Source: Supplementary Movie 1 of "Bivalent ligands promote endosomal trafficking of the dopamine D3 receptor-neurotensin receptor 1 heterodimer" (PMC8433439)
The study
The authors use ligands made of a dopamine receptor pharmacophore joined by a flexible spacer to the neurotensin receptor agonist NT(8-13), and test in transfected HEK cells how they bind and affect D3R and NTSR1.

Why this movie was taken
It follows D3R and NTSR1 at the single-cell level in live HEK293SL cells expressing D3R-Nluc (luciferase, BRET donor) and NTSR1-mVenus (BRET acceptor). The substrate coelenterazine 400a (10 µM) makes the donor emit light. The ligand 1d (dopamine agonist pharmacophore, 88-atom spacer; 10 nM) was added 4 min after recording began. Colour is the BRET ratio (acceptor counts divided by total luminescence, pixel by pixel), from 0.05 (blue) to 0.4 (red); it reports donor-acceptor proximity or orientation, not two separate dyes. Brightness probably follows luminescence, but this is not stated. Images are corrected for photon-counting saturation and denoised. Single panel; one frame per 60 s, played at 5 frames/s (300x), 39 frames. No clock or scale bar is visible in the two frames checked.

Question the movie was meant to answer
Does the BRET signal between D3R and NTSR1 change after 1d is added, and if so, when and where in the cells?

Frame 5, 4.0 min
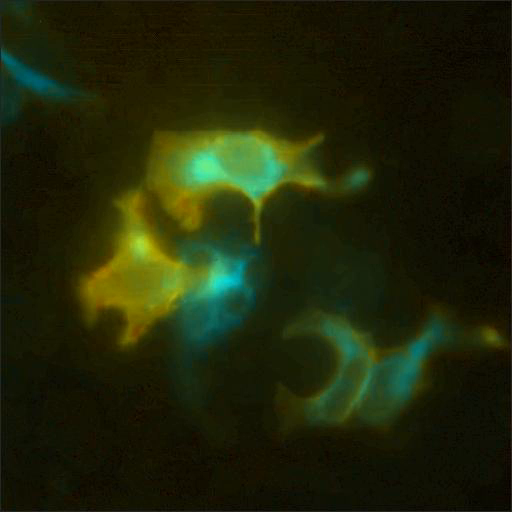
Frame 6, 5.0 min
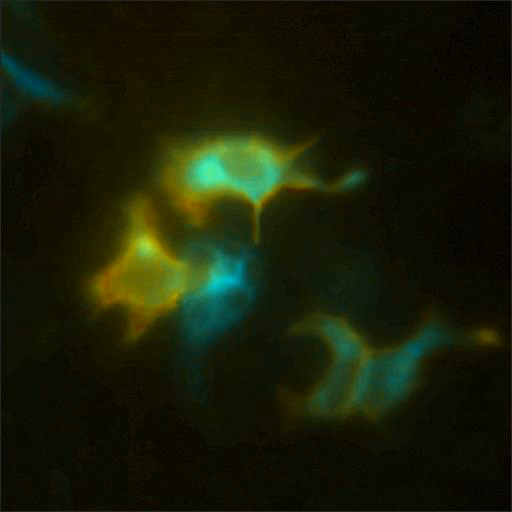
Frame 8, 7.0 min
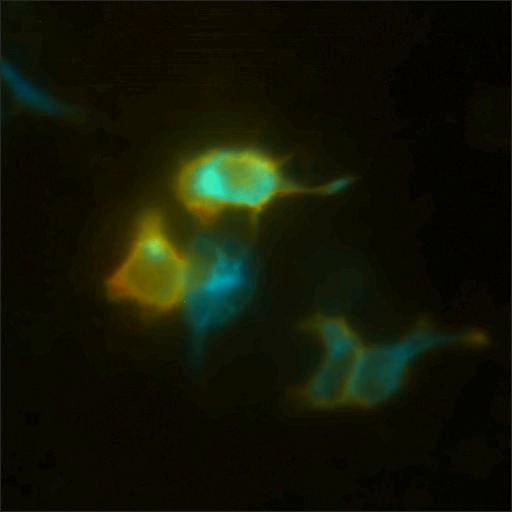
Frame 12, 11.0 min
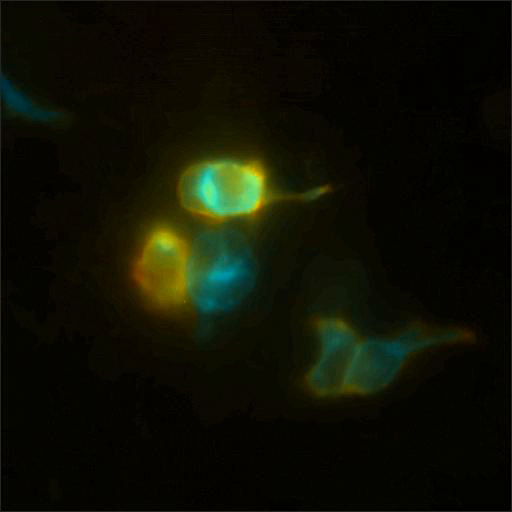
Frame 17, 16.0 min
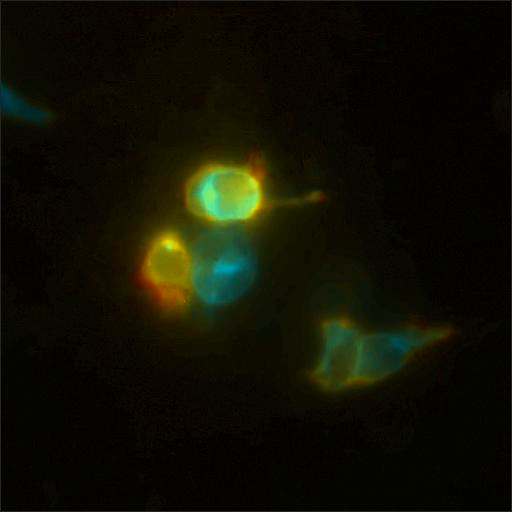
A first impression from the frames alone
Rounding is fast, near-synchronous and unreversed, and comes before most of the BRET rise. Seen: every cell keeps its outline for 3 min. From 4 to 5 min sheets and corners draw in, the cluster covers about half its area by 11 min, and no cell respreads by 38 min. Most of the lasting ratio climb comes later (about 7 to 18 min), and the low-ratio neighbour rounds as well. Known: NTSR1 couples mainly to Gq, also to G12/13, and both can reach RhoA. Inference: signalling through NTSR1, possibly needing few occupied receptors, contracts the cells before most D3R-NTSR1 pairs form. The lack of recovery is notable because agonist-occupied NTSR1 usually desensitises, so either signalling is sustained, adhesion stays lost, or the cells are stressed by addition, substrate or cooling. The background asks only about BRET, so this shape response is an unexplained second readout.

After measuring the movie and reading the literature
Cells round up within minutes of ligand addition
In one recording, cells carrying the neurotensin receptor pull in within a few minutes of adding a two-headed ligand and do not spread again by 38 minutes; the paper mentions shape changes in one sentence, and its Figure 5 shows that cells with a different partner receptor keep their shape.

What could not be tested comes first: this movie has no vehicle, NT(8-13), antagonist or ROCK-inhibitor condition, and the paper has no second movie. The event is seen; its cause is inferred.

Seen: before ligand the cells are flat, and areas vary by under 2% over four frames. From the addition frame, 4 of 4 well-framed regions of one movie draw in. Half the eventual loss is reached at 5.3 to 7.4 min, final areas are 32 to 54% of the start, and 0 of 4 respread by 38 min. Drift, saturation and choice of relative threshold do not explain this. Onset is shared, but the low-ratio cell and pair go on shrinking past 15 min.

The ratio mostly lags, with limits. In a fixed core of each region, half of the lasting rise comes at 12, 7, 18 and 13 min, against 6, 6, 8 and 6 min for area: clear in three of four, one frame in the fourth. Against the lag, the ratio jumps at the addition frame in every region and in empty background, and by first crossing two regions pass half their rise before their area does. Luminescence also falls to 0.47-0.70 of the start by frame 9, and two cells lose sharpness. The early ratio is therefore unsafe, and no ratio counts receptor pairs. 'Before most pairs form' is not shown.

Cause: the key evidence is Fig. 5. In a second field 3 of 3 scorable D3R+NTSR1 cells round, while 0 of 4 well-framed D3R+CXCR4 cells do so with the same ligand and substrate. That makes handling, substrate and D3R agonism less likely, but it is one control field in another dish. 1d is a full NTSR1 agonist for Gq, EC50 3.5 nM with D3R. GPR55 rounds HEK293 cells in about 5 min through RhoA and ROCK, and NK1R gives ROCK-dependent blebbing. I infer a similar route. Whether NTSR1 alone suffices, or the complex is needed, cannot be told, since all imaged cells carry D3R. Lack of recovery is not notable: GPR55 rounding takes about 60 min to reverse, and this recording stops 34 min after ligand.

The nearest known work is the source paper itself, which states that shape changes occur upon ligand addition and shows the receptor contrast without discussing it. What remains is a time course from one movie and an untested attribution to NTSR1. The finding is real, ordinary for an agonist of this receptor class, and already noted. Its use is as a warning that shape and single-cell BRET change together.

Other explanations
(1) Handling, fluid addition, substrate or cooling: about 13%. For: ratio jump also in background, and luminescence loss, at the addition frame. Against: 0 of 4 CXCR4 cells round under the stated same treatment, but one separate dish cannot exclude a dish effect.
(2) D3R agonism by the dopamine end of 1d: about 2%. Against: the donor D3R is also present in the CXCR4 cells.
(3) Contraction that needs the D3R-NTSR1-ligand complex, not NTSR1 alone: about 10%, counted within the NTSR1 reading. Not separable, since every imaged cell has D3R. Against: 1d activates NTSR1 alone in the Gq assay.
(4) Display or focus artefact for the shape change: under 5%. Against: same result at relative thresholds of 15-35%, and edges and sheets visibly move in. Sharpness loss in two cells is on its side.
(5) Rounding itself contributes to the ratio rise: about 40% for some contribution; the authors raise it. Against it as sole cause: the ratio still rises in a fixed core in 4 of 4, although a fixed core does not remove the overlap of membrane above and below in a thicker cell; plate BRET also shows the 1d increase (Fig. 3c, a check batch).

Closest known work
Nearest: PMC8433439 (source; passages, Methods and figures opened): same event, one sentence plus Fig. 5. What is left over: the time course, persistence to 38 min, and an explicit attribution to NTSR1, which remains untested.
PMC9504244 (opened): GPR55 agonist rounds about 80% of GPR55-HEK293 cells within 5 min, RhoA/ROCK dependent; different receptor, returns by about 60 min, later than this movie ends.
PMC3443220 (passages opened): NK1R causes ROCK-dependent blebbing in HEK293; blebs, not smooth rounding.
PMC11251043 (passages opened): neurotensin activates G12/G13 through NTS2 in HEK cells, so it is not evidence for NTSR1.
PMC4963535 (opened by keyword): earlier D2R/NTSR1 bivalent ligands; no cell-shape passage found.
PMC7021812 (abstract only): 5-HT4R-G13-RhoA rounding in neuroblastoma cells.
Ten searches found no dedicated report of NTSR1-driven HEK rounding; these searched titles and abstracts only.

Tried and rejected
Overlapping 5-min integration windows (Methods give 15 x 20 s per image): frame-difference noise is near plateau by lag 2 (0.68, 0.75, 0.77 at lags 1, 2, 5), which favours mostly independent frames, but denoising and compression weaken the test, so smearing of timing over a few minutes is not excluded. Both readouts would be smeared alike. Drift: rejected (1.6 px or less). Saturation: at most 3 pixels. Fixed global threshold: exaggerates shrinkage as the image dims. Largest-component mask in a check: failed for the upper cell, areas unused. Lag by first crossing: goes against the claim in two regions because of the frame-5 jump; reported. Fixed-core ratio: supports the lag clearly in 3 of 4. Edge cell: unreliable.

